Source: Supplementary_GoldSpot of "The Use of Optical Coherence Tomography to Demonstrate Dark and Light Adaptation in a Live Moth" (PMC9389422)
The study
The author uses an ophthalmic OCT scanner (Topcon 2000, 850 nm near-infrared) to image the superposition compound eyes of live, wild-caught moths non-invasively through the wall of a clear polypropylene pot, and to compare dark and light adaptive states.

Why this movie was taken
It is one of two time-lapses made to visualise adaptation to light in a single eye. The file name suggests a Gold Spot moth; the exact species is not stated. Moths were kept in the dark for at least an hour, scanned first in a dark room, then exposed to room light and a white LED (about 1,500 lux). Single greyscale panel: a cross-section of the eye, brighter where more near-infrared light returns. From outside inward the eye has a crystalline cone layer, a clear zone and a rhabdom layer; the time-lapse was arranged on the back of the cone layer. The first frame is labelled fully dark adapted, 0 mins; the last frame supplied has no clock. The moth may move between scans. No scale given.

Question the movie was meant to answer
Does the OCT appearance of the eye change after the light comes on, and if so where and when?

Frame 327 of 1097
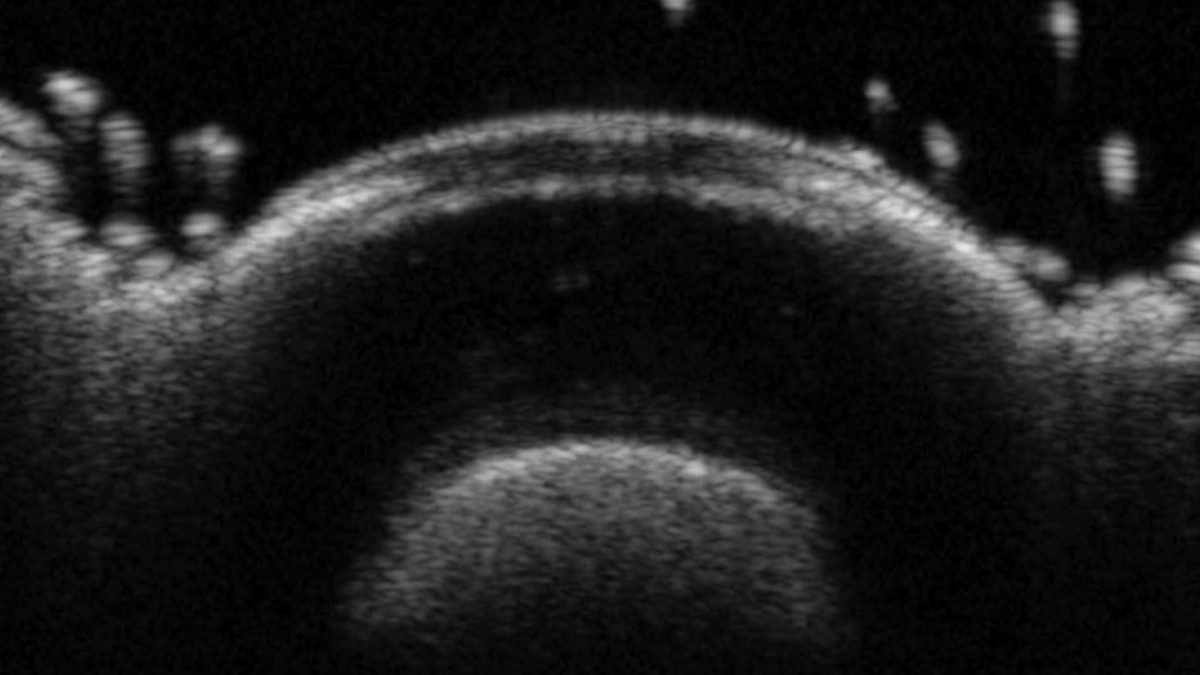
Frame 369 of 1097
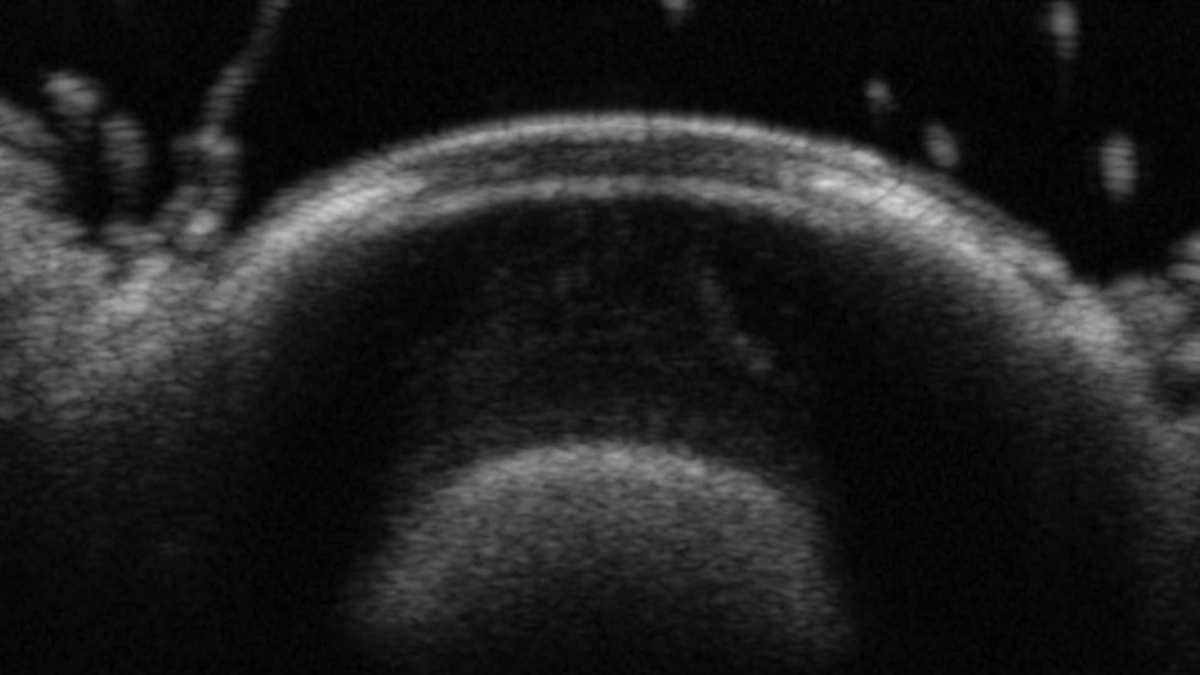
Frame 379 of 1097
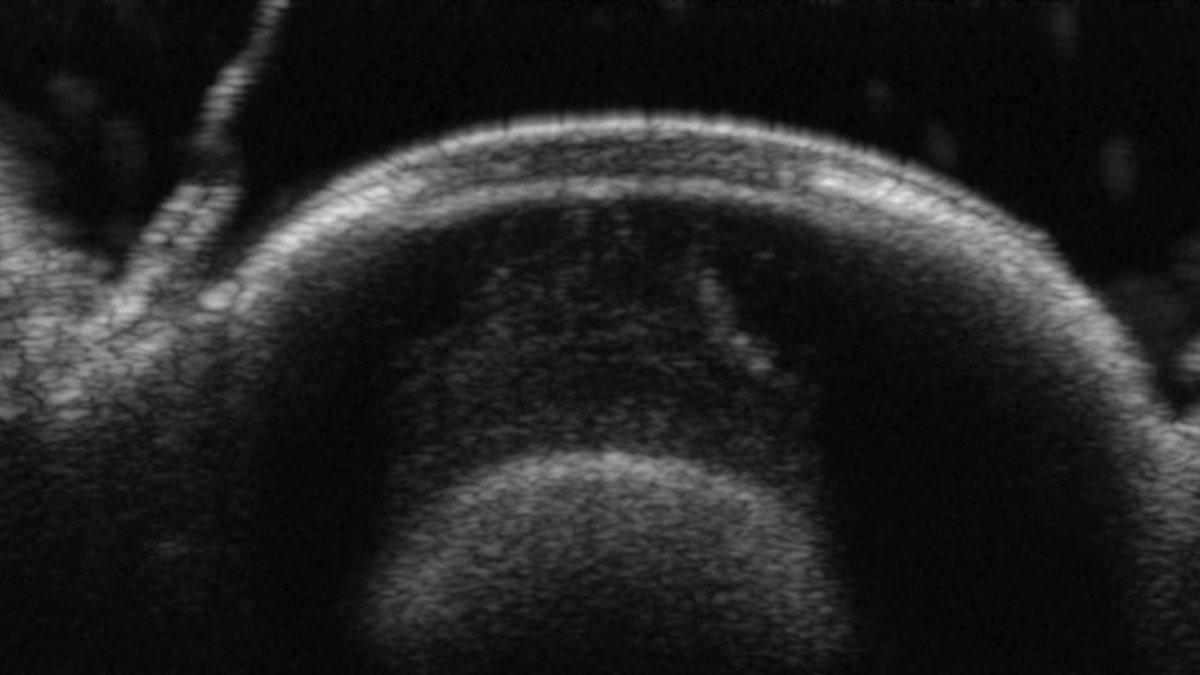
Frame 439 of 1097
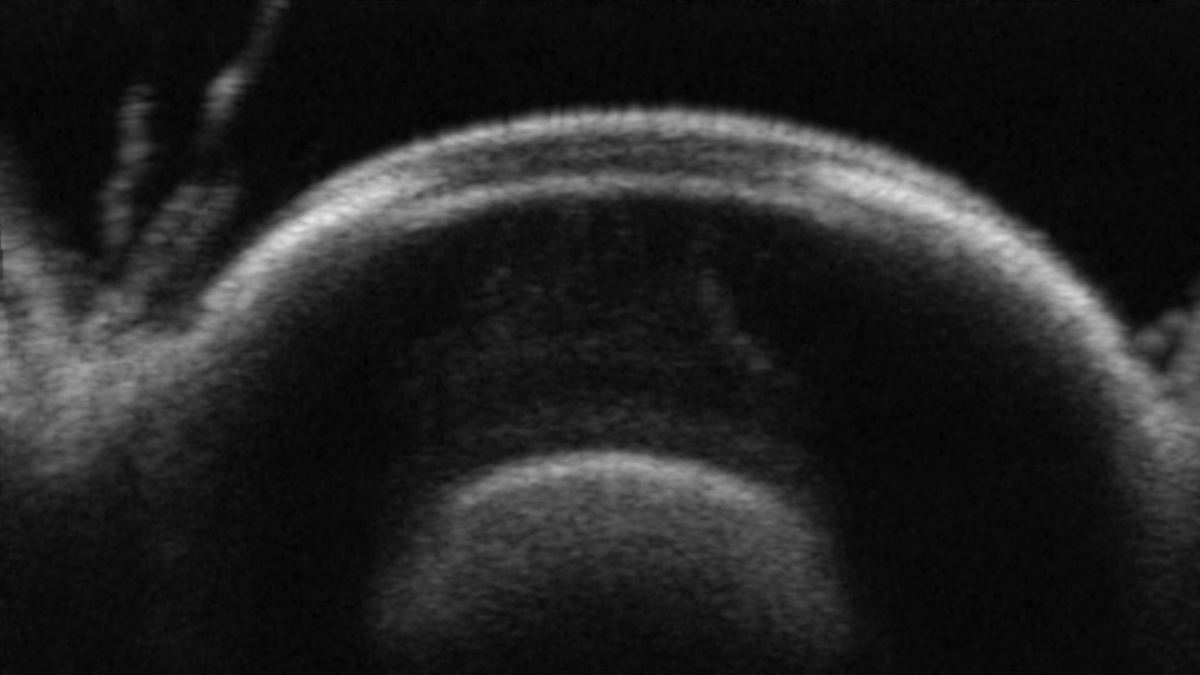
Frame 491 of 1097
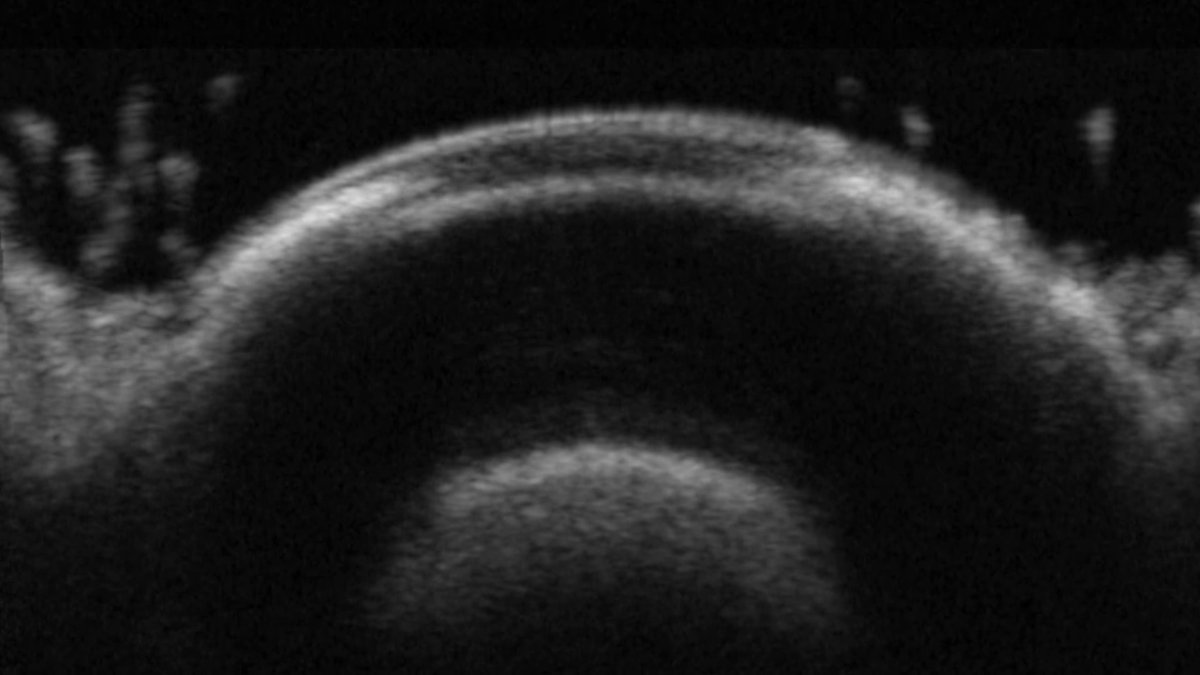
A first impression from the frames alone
The 3- and 6.5-minute scans appear to cut nearly the same section, exposing a small early change the notes put down to section. Seen: a similar trio of scale tips stands at one eye margin in both scans, and a similar set of isolated scales lies beyond the other margin. The 4- and 5-minute scans between them show different structures. The notes treated every scan as a new section and did not use this match. Within the pair, by eye, the 6.5-minute scan has lost the few clear-zone flecks, has less haze just outside the rhabdom boundary, a duller rhabdom return, and a softer tail of scatter behind the cones, mainly on the flanks. Inference: with section roughly held, these may be the first signs of light adaptation, several minutes before the obvious band at 18 minutes. That would shorten the apparent delay.

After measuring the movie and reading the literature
Possible early light response in one moth eye
In one live Gold Spot moth, two scans that cut nearly the same slice of the eye differ in a way that could be an early step of light adaptation, with a brighter back of the cone layer at 6.5 than at 3 minutes, but a small tilt or slice change has not been ruled out.

The deciding tests cannot be run here: there is no moth kept in the dark and scanned on the same schedule, no repeat scan of a fixed section, and no raw data. What follows rests on one pair of scans from one eye.

A nocturnal moth shades its eye by moving pigment from between the cones to just behind them. The Gold Spot movie shows a thick bright band there at 18 minutes. Had this started by 6.5 minutes?

The first reader's main point holds. The 3- and 6.5-minute scans share a trio of scale tips, isolated scales and a marginal bump. This pair ranks first of all 55 for scale texture, narrowly (0.854, next 0.838); the landmarks align after about 4 degrees of roll. The sections are close, but tilt out of the plane is unknown.

Within the pair the back of the cones rises from 0.69 to 1.02 of corneal brightness in the centre, and scatter behind the cones rises two- to fourfold. The cornea and the layer beneath it barely change while the rhabdom falls, so one global contrast edit cannot explain the pair. The centre ratio is 0.62-0.78 in 12 of 12 dark-like scans from two moths and at least 0.88 in 14 of 14 scans during or soon after light adaptation. In the Yellow Underwing it climbs with time in light and falls back in the dark. That favours an early stage of adaptation.

Several measurements speak against it. In absolute grey the 6.5-minute cone is no brighter than at 0, 4 or 5 minutes; the ratio is high because the cornea is dim. The tail is matched or exceeded in the 90-minute dark scan. Cone contrast against the layer above is higher than in any light-adapted scan. On the flanks, dark-like scans of the other moth reach 1.01. Rhabdom dimming and fleck loss fall within the spread of the earlier scans, and the softening is not mainly on the flanks. In the Yellow Underwing nothing clear happens by 6 minutes, and haze and flecks do not fade early.

I therefore put early adaptation at about 55% and a tilt, section or corneal effect at about 30%. Pigment as the cause is inferred. For timing, no scan was taken between 6.5 and 18 minutes, so 18 minutes was never a measured onset; the 5-minute ratio is still dark-like, so a lag of about five minutes would remain.

The source reports an unquantified short delay and shows neither scan in its seven figures. Tortricid eye glow begins to fall within seconds, so a graded early start is ordinary biology. What remains new is a near-matched pair and a candidate measure needing a dark-kept control.

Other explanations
1. Residual tilt, section or corneal reflectance (about 30%). For: about 4 deg roll, out-of-plane position unmeasured, dim cornea, flank ratios up to 1.01 in dark scans of the other moth, 3-min windows up to 0.98. Against: centre ratio held at 0.62-0.78 in 12 of 12 dark-like scans; low cornea alone does not force a high ratio (3 min: cornea 113, ratio 0.71; Yellow Underwing 8 min: 128, 0.71). Across all Gold Spot scans ratio and corneal brightness correlate at -0.57, in Yellow Underwing +0.37.
2. Depth placement, focus or sensitivity roll-off (about 7%). The frame was repositioned (black strip). Against: the change is not smooth with depth.
3. Gain, contrast editing, frame averaging (about 5% for the cone; more likely for haze and flecks). Air noise SD 4.17 v 2.5. The monotone-curve test excludes a global edit between the two scans only.
4. Motion blur (2%): centre corneal rise 8 px in both.
5. Light-independent drift or handling response (about 1% assigned, but untestable). The source's skipper control is a different insect.
Within the leading explanation, a change in cone shape or refractive index cannot be separated from pigment transport.

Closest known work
PMC9389422 (source, opened): same movie; reports a short delay and about 30 min total. Differs: no quantification and no matched pair.
PMC13086707 (passages opened): nearest independent time course; tortricid eye-glow brightness falls after a 2-4 s delay under UV. Differs: other family, eye glow rather than OCT depth profile, seconds rather than minutes. An early graded start is therefore expected.
PMC10889546 (passages opened): armyworm ultrastructure; calls pigment migration well documented; no time course.
PMC5575869, PMC10883378: search openings only.
Collins 1934, Day 1941, Höglund 1963, Post & Goldsmith 1965 and Dreisig 1981 were not opened and may describe the lag.
Left as new: only the near-matched pair and the cone-back/cornea ratio as a candidate OCT measure.

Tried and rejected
Plain-shift registration (residuals up to 44 px). Contaminated air background at 3 min, replaced by clean air. Rhabdom dimming and fleck loss as evidence (both within the spread of 0-5 min). Left-sector half-decay (depends on registration). Flank cone ratio as a marker (dark scans of the second moth reach 1.01). Cone-to-middle-layer contrast as a marker (no separation of dark from light). Tail relative to cone peak as proof of early spread (within dark range). The earlier two-stage claim (tail and cone rise together in the Yellow Underwing). The statement that 6.5 min lies beyond all dark-like scans on the tail was wrong: the 90-min dark scan exceeds it. Possible re-use of the 6.5-min scan in Fig. 5 Moth 4: rejected. The 90-min window value of 2.05 is an occlusion artefact.

